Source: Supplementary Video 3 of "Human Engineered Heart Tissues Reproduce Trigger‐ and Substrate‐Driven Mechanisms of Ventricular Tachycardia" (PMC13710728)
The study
The authors grow small heart tissues (EHTs, about 4 mm long) from human iPSC-derived cardiomyocytes and primary human ventricular fibroblasts (3:1) in collagen, anchored between two silicone pillars, and optically map their electrical and calcium activity.

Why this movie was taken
It is part of the baseline description of untreated tissue. The EHT is paced at 1 Hz (cycle length 1000 ms) by point stimulation on its right side, at 37 °C, with blebbistatin to suppress contraction. Top: the same EHT imaged simultaneously for voltage (left, dye RH-237) and calcium (right, dye Rhod-2); colour is normalized signal intensity, blue low to red high. Below: normalized fluorescence (0-1) over 0-1000 ms at three circled regions, ROI1 to ROI3, numbered left to right. Recorded at 1000 frames/s, about 22 µm resolution; no scale bar. The printed clock runs 0.00-6.00 s although the trace axis spans 1000 ms; how the two relate is not stated. The cell line is not stated for this tissue.

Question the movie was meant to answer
How do the voltage and calcium signals change across the tissue and over time during pacing?

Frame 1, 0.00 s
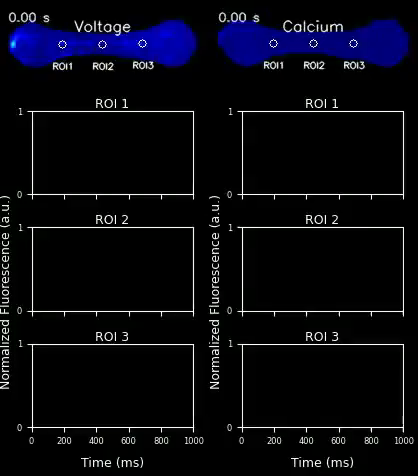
The heart tissue is resting between beats, its cardiomyocytes polarised and their cytosolic calcium low: RH-237 and Rhod-2 signals are near their minimum along almost the whole strip, and no trace has begun. The tissue widens into bulbs at its two ends, where it is anchored to the pillars, and narrows into a shaft that carries the three recording sites.

In cardiac muscle generally, a stimulus opens sodium channels, and current passing through gap junctions brings neighbouring myocytes to threshold. Depolarisation then opens L-type calcium channels, and the entering calcium triggers further release from the sarcoplasmic reticulum, to a degree that varies with iPSC-myocyte maturity. Potassium currents repolarise the membrane, while SERCA and sodium-calcium exchange clear the calcium. The fibroblasts do not fire action potentials, but may support the matrix or load the myocytes electrically. Because blebbistatin blocks myosin, the signals should report excitation and calcium with little motion.

Pacing from the right tests whether ROI3 activates before ROI2 and ROI1, and whether voltage leads calcium. One small spot at the left tip already has a raised voltage signal without matching calcium. It lies opposite the pacing site, so it is probably edge noise or normalisation; a single frame cannot exclude local depolarisation.

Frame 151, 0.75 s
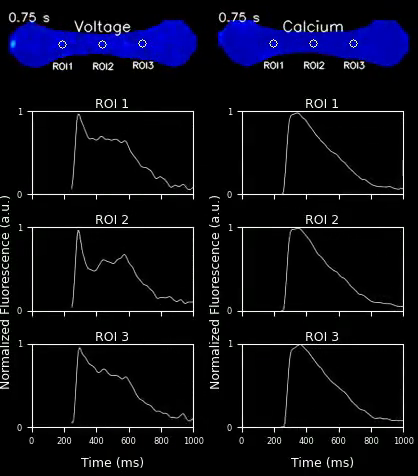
The tissue has completed one full paced beat and is almost back at rest. The plotted trace grows by 750 ms over 0.75 s of clock, so the clock gives recording time. At 0.02–0.03 s RH-237 signal is highest in the right bulb and lowest in the left, and Rhod-2 repeats the gradient about 10 ms later: excitation spreads from the pacing site, probably through gap junctions, and triggers calcium entry and release. The left bulb reaches half its voltage signal only about 12 ms after the right.

The traces rise in the opposite order, ROI1 first, but the trace headed ROI1 has the values of the map's right-hand circle, so the panels are mirrored left to right.

RH-237 peaks in about 40 ms, drops early, holds a plateau until roughly 330 ms, then falls: probably sodium entry, partial early repolarisation, L-type calcium current, then potassium currents. Calcium crests broadly and is already near half at 0.33 s, as if SERCA and exchanger clearance outpace entry during the plateau. The left bulb holds it slightly longer.

At about 0.12 s, with calcium at its crest, narrow low and high voltage bands appear side by side; ROI2's notch lies in one. The left tip then dips below its own resting signal. Residual motion explains both better than local currents.

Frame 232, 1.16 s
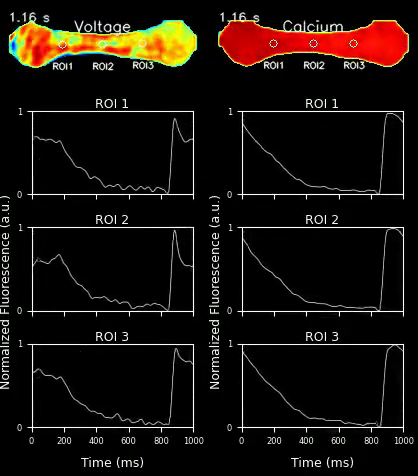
The pacing stimulus has captured the tissue again: after resting until about 1.0 s, with calcium removal almost complete, the cardiomyocytes fire a second beat roughly 1000 ms after the first, matching 1 Hz pacing one-to-one. At 1.02 s RH-237 signal is highest in the right bulb, intermediate along the shaft and still near rest in the left bulb, while Rhod-2 has only begun to rise, also from the right. This fits a wave spreading from the pacing site, probably through gap junctions, with voltage leading calcium.

The right-to-left order repeats the first beat. Trace ROI1 again rises a few milliseconds before trace ROI3, as expected if the panels are mirrored and ROI1 plots the right-hand site.

By 1.16 s the membrane is past its early drop and on the plateau, probably held by L-type current. Calcium has just passed its peak and stays highest in the left bulb, as expected where activation came last. The patchy voltage plateau is not random noise, because the same narrow bands stood in the same places at this phase of beat one. They accompany the calcium crest while calcium itself stays smooth, so residual motion is likely.

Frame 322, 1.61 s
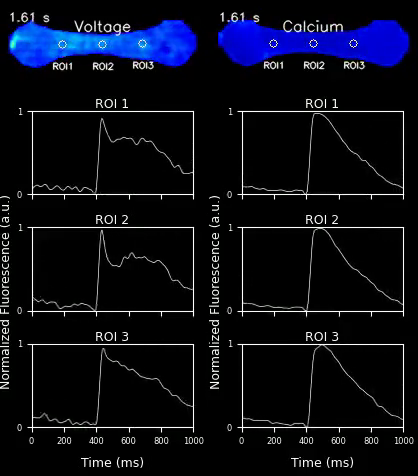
The cardiomyocytes are ending the second beat, and they start clearing calcium well before the membrane repolarises. By about 1.31 s Rhod-2 has fallen to roughly half its peak while RH-237 still sits on the plateau near 0.65. Probably L-type channels are inactivating and SERCA reuptake already exceeds calcium entry and release. The rapid voltage fall begins only around 1.35 s, about 340 ms after the upstroke as in the first beat, presumably as potassium currents overtake the fading calcium current.

Calcium is nearly cleared by 1.61 s (about 0.1), when voltage is still near 0.25. That voltage tail is higher than at the same phase of beat one; drift or noise could explain it as well as slower late repolarisation.

Calcium recovers first in the right bulb, as expected where it rose first. Voltage also falls first there (about 0.35 at 1.44 s), but the middle of the shaft is last (0.53) and the late-activated left bulb lies between (0.44), so repolarisation does not simply retrace the activation wave. The left-tip voltage spot remains raised, still probably artefact.

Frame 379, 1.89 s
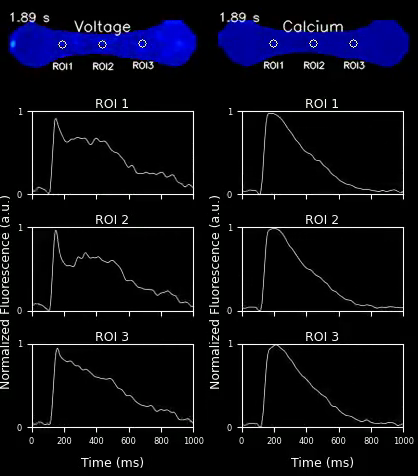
The cardiomyocytes finish recovering from the second beat, with calcium again settling before the voltage signal. Rhod-2 falls from about 0.1 to a flat baseline near 0.04 by roughly 1.75 s at all three sites, probably because SERCA and the sodium-calcium exchanger have brought cytosolic calcium back to its resting level. There is no second release, so the tissue shows no aftercontraction-type calcium event before the next stimulus, due near 2.0 s.

RH-237 recovers in two steps: it lingers around 0.2–0.25 until about 1.77 s, then drops to 0.05–0.1 by 1.89 s. The lingering shoulder appears at all three sites but was not seen in beat one. With calcium flat and no renewed upstroke, an early afterdepolarisation is unlikely; baseline drift or slight residual motion is my first guess, though slow final repolarisation remains possible.

The right bulb now carries slightly more voltage signal than the left, so my right-first recovery order does not hold for this late tail. The left-tip spot has faded but persists.

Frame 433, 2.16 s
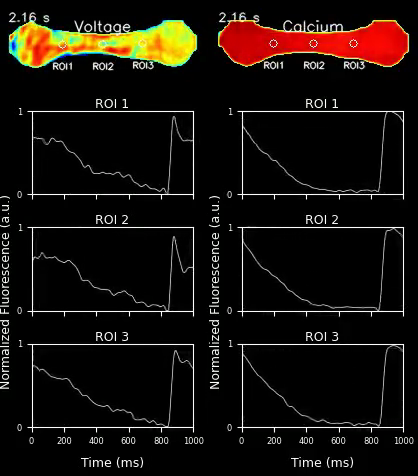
The cardiomyocytes fire a third paced beat at about 2.0 s, so capture remains one-to-one. RH-237 had first settled to about 0.03, which shows the long voltage tail ended in full recovery. At 2.03 s excitation is well under way in the right bulb and shaft (about 0.6–0.7) while the left bulb has only begun to rise (0.25); Rhod-2 follows the same gradient at a lower level. The upstroke lasts longer than the crossing, so most of the strip rises together. The left bulb reaches half its voltage signal about 12 ms after the right, and the shaft conducts at very roughly 25–35 cm/s. That is of the order of ventricular stem-cell heart tissue paced at 1.5 Hz (21 ± 4 cm/s, PMC6946709), as expected with good gap-junction coupling.

By 2.16 s the membrane is on its plateau and calcium has just begun to fall. ROI2 again has the deepest notch (about 0.46), inside a low-voltage band that lies little more than 0.1 mm from one that stays high. Coupling should smooth such steps, and the same bands returned in each beat at the calcium crest, so residual motion is the likely cause. The left tip dips far below its surroundings at that moment, which fits motion too.

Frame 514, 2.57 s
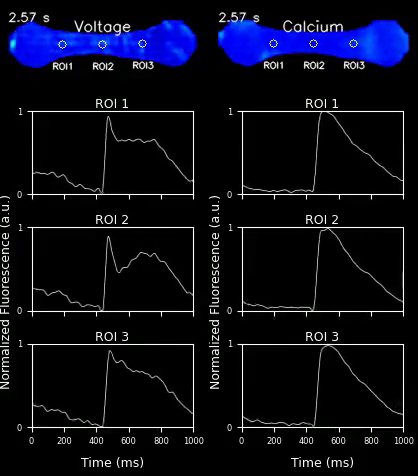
The cardiomyocytes repolarise and clear calcium from the third beat. Calcium again leads: Rhod-2 is near 0.45 at 2.36 s while RH-237 still holds around 0.6. The voltage fall begins about 320–340 ms after the upstroke, so the start of repolarisation is reproducible over three beats. Calcium decline slows slightly from about 2.27 s, perhaps because L-type entry during the plateau partly offsets SERCA uptake.

At 2.57 s both signals are low together (voltage 0.16–0.20, calcium 0.11–0.16). Beat two had voltage near 0.26 at this phase, so its long tail is not fully repeated, which favours drift or noise over a fixed slow repolarisation; complete calcium clearance before voltage recovery is therefore not a constant feature.

ROI2 rebuilds its voltage from 0.46 to 0.70 as calcium falls, whereas trace ROI3, which plots the left shaft site, slopes steadily downward. ROI2's hump is probably the return of a displaced spot rather than a spike-and-dome current: the neighbouring bands converge on the same level as it rises, and the stripes have faded by 2.25–2.30 s. The left bulb's excess calcium also disappears as decay proceeds.

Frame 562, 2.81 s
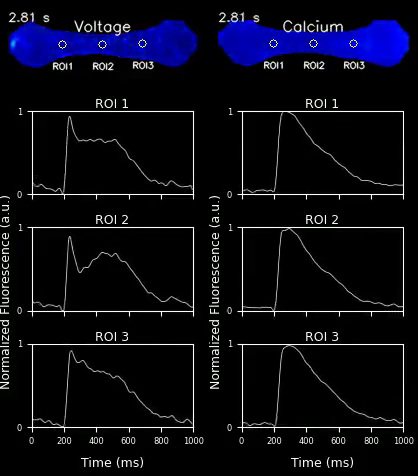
The cardiomyocytes finish repolarising after the third beat and return to rest, ready for the stimulus due near 3.0 s. RH-237 drifts from about 0.16–0.20 to 0.03–0.05, so the membrane is fully recovered 800 ms after the upstroke. A ripple of about 0.05 near 2.67 s appears at all three sites, but no calcium release follows. A triggered afterdepolarisation is therefore unlikely, and shared noise or drift is likelier.

Rhod-2 falls only slightly, to about 0.06 in the middle and left shaft, but levels near 0.11 in trace ROI1, which plots the right shaft site. At a similar phase of beat two, all sites were near 0.04. SERCA and the exchanger have probably done most of their work, and the remaining offset could be slower local clearance or baseline drift.

The map agrees: the right bulb and its neck keep slightly more calcium signal (about 0.09) than the left (0.04), although voltage there is no higher. The right-first calcium recovery of beat two therefore does not extend to this late tail.

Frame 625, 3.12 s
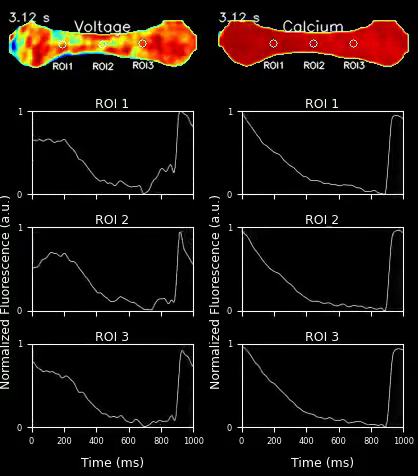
The cardiomyocytes fire a fourth paced beat at about 3.0 s, so capture remains one-to-one. At 3.02 s voltage is highest in the right bulb and falls toward the resting left bulb while calcium is still nearly flat. By 3.08 s the whole tissue is depolarised and calcium-loaded, and by 3.12 s early repolarisation has begun with Rhod-2 near its peak.

This beat differs in its lead-up: from about 2.84 s RH-237 rises in the right bulb, patchily at first, to about 0.33 by 2.91 s, then stays level and dips just before the stimulus; the left half stays below 0.1 and calcium keeps settling. Pacemaker-like diastolic depolarisation is possible in iPSC-derived myocytes. However, a step that levels off instead of accelerating toward threshold, absent before earlier beats, makes drift or motion near the pacing site likelier.

Trace ROI1 shows this step most and trace ROI3 least, as expected with mirrored panels. The right side also keeps a raised voltage signal into the beat (about 0.9 at 3.12 s, against about 0.67 in beat three), as an added offset would.

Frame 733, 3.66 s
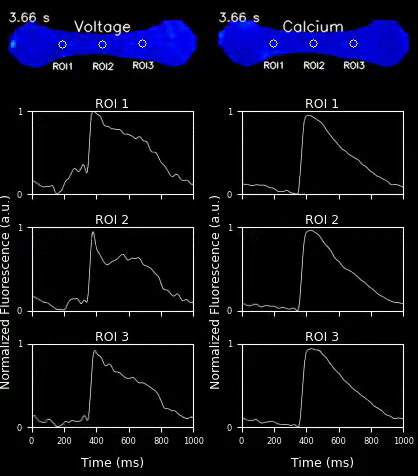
The cardiomyocytes repolarise and clear calcium from the fourth beat, again with calcium leading: by 3.39 s Rhod-2 is down to about 0.4 while RH-237 remains near 0.5–0.6. The faster voltage fall starts roughly 330 ms or more after the upstroke, and by 3.66 s both signals are near 0.1. The voltage rise before this beat therefore left no obvious delay in recovery or disturbance in calcium handling. The plateau in trace ROI1, the right shaft site, is higher than in beat three (about 0.8 falling to 0.7, against 0.65), as if the offset persisted into the beat, which favours drift or motion over pacemaker activity.

At 3.30 s the left bulb retains more calcium than the right, consistent with its later activation, and trace ROI3 is correspondingly the higher one. Voltage does not recover right-first: the right side lingers slightly at 3.48 s.

The left tip handles calcium like the rest of the left bulb, slightly late. Its voltage signal dips to 0.08 at the calcium crest, climbs to 0.7 and settles near 0.25. Its resting spot is thus probably a normalisation effect, because a motion dip, not rest, sets that point's minimum.

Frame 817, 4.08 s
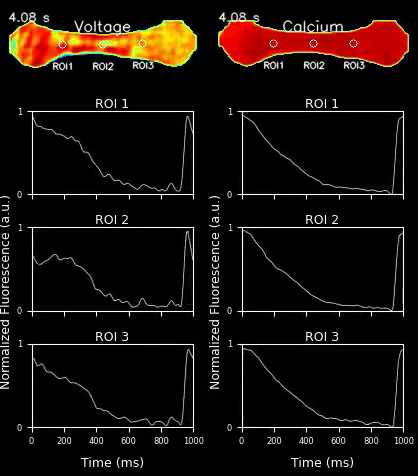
The cardiomyocytes rest fully and then fire a fifth paced beat just after 4.0 s, so capture remains one-to-one. Through diastole RH-237 stays near 0.05–0.1 and Rhod-2 settles to about 0.03. The creep before beat four does not return, and trace ROI1 peaks at about 0.95 instead of 1.0, favouring a passing offset over regular pacemaker depolarisation. A small voltage bump at 3.94 s appears at all three sites together without calcium release, so shared noise is likelier than a triggered event.

By 4.08 s the right bulb and its neck have already dropped from their voltage peak while the left bulb remains high, as expected if the right fired first and began early repolarisation first. Calcium is near its crest everywhere, perhaps still rising slightly in the left bulb. Trace ROI1 has fallen further (0.73) than ROI3 (0.83), opposite to the maps, which again supports mirrored trace labels. Left-bulb stripes recur without a calcium counterpart, so beat-locked motion remains the likelier cause.

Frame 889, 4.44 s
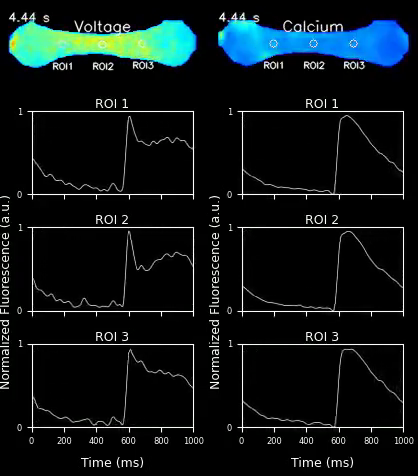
The cardiomyocytes hold the fifth beat's plateau while clearing calcium, then begin to repolarise. Rhod-2 crests near 4.09 s and falls to about 0.4 by 4.38 s, while RH-237 remains near 0.6–0.7. The faster voltage fall starts only around 4.37–4.39 s, so calcium again leads recovery.

The plateau may have lasted slightly longer: at 4.44 s voltage is about 0.48–0.55, against 0.37–0.43 exactly one second earlier, whereas calcium is nearly identical (about 0.3). A small delay in potassium-driven repolarisation is possible, but beat-to-beat drift could produce the same offset. Trace ROI1's plateau is back near 0.6–0.68, so the elevation seen in beat four was transient.

Both bulbs now carry less voltage signal than the shaft, the right slightly less than the left, so repolarisation does not simply retrace the activation wave. Calcium does stay higher in the late-activated left bulb. Voltage stripes peak around 4.14 s and fade by 4.26 s, while calcium remains smooth, again suggesting motion.

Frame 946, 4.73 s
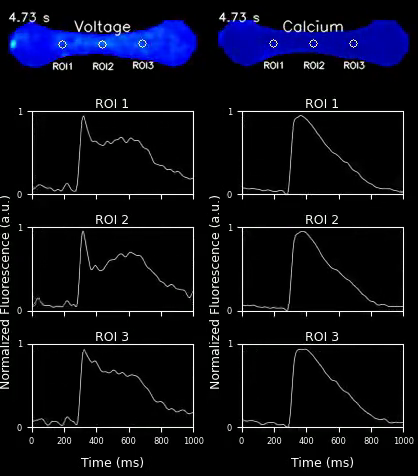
The cardiomyocytes repolarise from the fifth beat and return cytosolic calcium to rest, with calcium finishing well ahead of voltage. RH-237 falls from about 0.5 to 0.35 within 50–60 ms, then declines more gradually to roughly 0.2 at 4.73 s, as expected when potassium currents end the plateau. Rhod-2 falls from about 0.3 to a near-flat 0.03–0.06 by 4.6 s, presumably through SERCA and exchanger clearance.

The voltage offset noted at 4.44 s persists: the signal is about 0.1 higher than one second earlier, while calcium is slightly lower. Beat two showed this same pattern, whereas beats three and four did not, so it varies irregularly. Drift seems likelier than prolonged calcium entry, though slow late repolarisation remains possible.

The left bulb, activated last, loses its voltage signal before the shaft and right side, further evidence that recovery does not retrace the activation wave. Its calcium excess fades by about 4.6 s.

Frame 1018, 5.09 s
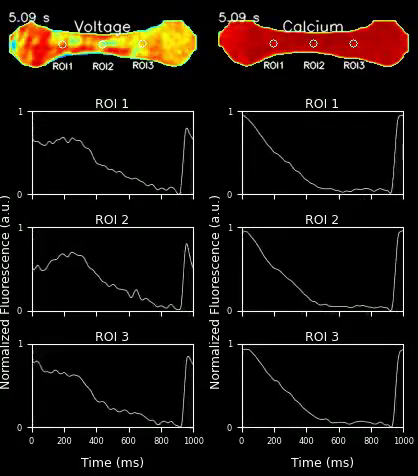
The cardiomyocytes finish recovering from the fifth beat, then fire a sixth just after 5.0 s, so capture stays one-to-one. RH-237 declines from about 0.2 to 0.05 by 4.91 s, so the raised voltage tail again ends in full recovery. ROI2 shows a brief bump near 4.74 s that is faint or absent elsewhere; calcium stays flat, so noise is likelier than an afterdepolarisation.

At 5.03 s the right bulb is partly depolarised (about 0.5) and the left bulb still near rest (0.15), with Rhod-2 following the same gradient at a lower level. Trace ROI1 rises before trace ROI3, as it should if ROI1 plots the right shaft site.

The voltage upstroke peaks lower, at about 0.80–0.85 against 0.95 before, while calcium still reaches about 0.95. A weaker sodium-driven upstroke with preserved calcium release is possible, but a baseline that also dips to zero suggests that drift contributes. By 5.09 s early repolarisation has begun. The lowest voltage lies in narrow bands of the shaft beside bands that stay high, in the same places as in earlier beats, so the depth there probably reflects motion as well as repolarisation.

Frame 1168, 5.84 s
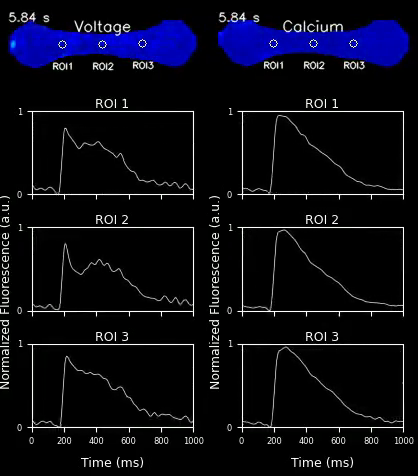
The cardiomyocytes complete the sixth beat and return to rest before the stimulus due near 6.0 s. On the plotted scale calcium's usual lead over repolarisation nearly disappears: Rhod-2 and RH-237 are both about 0.5 at 5.34 s, and both near 0.15 at 5.58 s. Most of this is scale, because the voltage peak and plateau are lower in this beat. Measured against its own height, voltage still reaches half about 370–380 ms after its upstroke and calcium about 285–310 ms after its own, so the clearance of calcium still precedes repolarisation. Calcium falls only slightly more slowly than in beat five (about 0.60 against 0.56 roughly 280 ms after the stimulus), which needs no change in SERCA uptake. The late voltage tail is lower than in beat five although calcium is no lower, which argues against residual calcium causing those tails.

A small voltage shoulder near 5.38 s appears at all three sites without a calcium rise, so shared noise is likelier than reactivation.

At 5.34 s the right bulb has less calcium than the left and slightly less voltage, so beat five's reversed late voltage order is not a fixed property. The persistent left-tip voltage spot again has no calcium counterpart at rest.

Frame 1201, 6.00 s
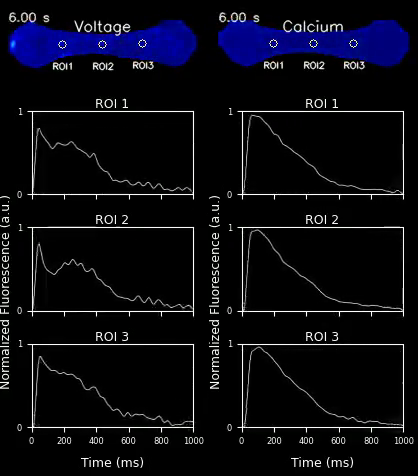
The cardiomyocytes stay at rest through the last part of diastole, with no spontaneous depolarisation or calcium release. Rhod-2 eases from about 0.06 to 0.02–0.03, close to its level before beat six, probably as SERCA and the sodium-calcium exchanger remove the last of the transient. RH-237 stays around 0.03–0.08, with only noise-sized ripples and none of the creep seen before beat four.

The seventh stimulus is due now, but earlier upstrokes began just after each whole second, so its absence at the end of the recording is not evidence of lost capture. Each of the six scheduled stimuli was followed by one beat.

With beat six complete, voltage and calcium at the left shaft site (trace ROI3) both rise about 6–7 ms after the right site (trace ROI1). Calcium therefore keeps a fixed delay of about 8 ms behind voltage at both sites, as expected if release follows the passing wave. The calcium crest looks later on the left (about 100 against 60–70 ms), but it is broad and flat and that gap varied or reversed in earlier beats, so it does not show slower release. The left-tip voltage spot persists without calcium, still probably artefact.

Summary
The tissue behaves as an electrically coupled cardiomyocyte strip. A stimulus at the right end depolarises nearby cells, and current, probably through gap junctions, recruits the rest. Calcium entry and sarcoplasmic reticulum release would then raise cytosolic calcium; the movie shows the rise, not its sources. Six paced beats followed one-to-one, starting just after 0, 1, 2, 3, 4 and 5 s, with full rest by 6.00 s.

In each beat, RH-237 peaked about 35–50 ms after the stimulus was due, dropped early, held a plateau until roughly 310–380 ms and then fell. Rhod-2 rose about 10 ms after voltage and crested later. It declined during the plateau, as expected if SERCA and sodium-calcium exchange outpaced entry and release. Potassium currents presumably ended the plateau.

Beats varied: voltage tails were longer after beats two and five, voltage stepped up in the right half before beat four (2.84–3.0 s), and beat six had a lower voltage peak (0.80–0.85). No extra calcium release appeared.

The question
Largely answered. Voltage rises first, calcium follows, and both return close to baseline in every beat. Maps at 0.03, 1.02, 2.03, 3.02, 4.02 and 5.03 s show excitation running from right to left, with calcium following. The left bulb reaches half-voltage about 12 ms after the right, and the shaft conducts at very roughly 25–35 cm/s, of the order of other ventricular stem-cell tissue (21 ± 4 cm/s at 1.5 Hz, PMC6946709). Calcium stays higher in the late-activated left bulb during decay, but voltage recovery has no fixed direction.

The trace panels are mirrored: trace ROI1 plots the map's right-hand circle and trace ROI3 the left. Read that way, traces and maps agree. Normalised signals cannot give absolute voltage or calcium concentration, and the sampling limits the speed estimate.

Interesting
1. Measured against its own height, calcium falls to half about 270–310 ms after its upstroke in every beat, always before voltage (about 330–435 ms). Voltage duration varies much more than calcium, short in beats one and four and long in two and five. Drift of the voltage dye, or repolarisation varying without affecting calcium, could explain this. I am confident of the pattern, not the cause. Test with microelectrodes, a longer recording and partial SERCA inhibition.

2. The middle site repeats a spike-and-dome voltage shape, but it lies in one of several narrow bands that appear in the same places at each calcium crest and fade by about 250–300 ms. Bands little more than 0.1 mm apart differ twofold while calcium is smooth, and across the shaft the dome averages out. Residual contraction despite blebbistatin is therefore likelier than transient outward current; even minimal motion can distort small optical voltage signals (PMC10952556). Confidence is moderate to high. Test with ratiometric imaging, motion tracking and more blebbistatin.

3. Before beat four the right half's voltage signal rose to about 0.33 within 80 ms, levelled off and persisted into the plateau, without calcium. Drift or motion near the electrode is likelier than pacemaker current, with moderate confidence. Test by recording unpaced tissue and by blocking the funny current.

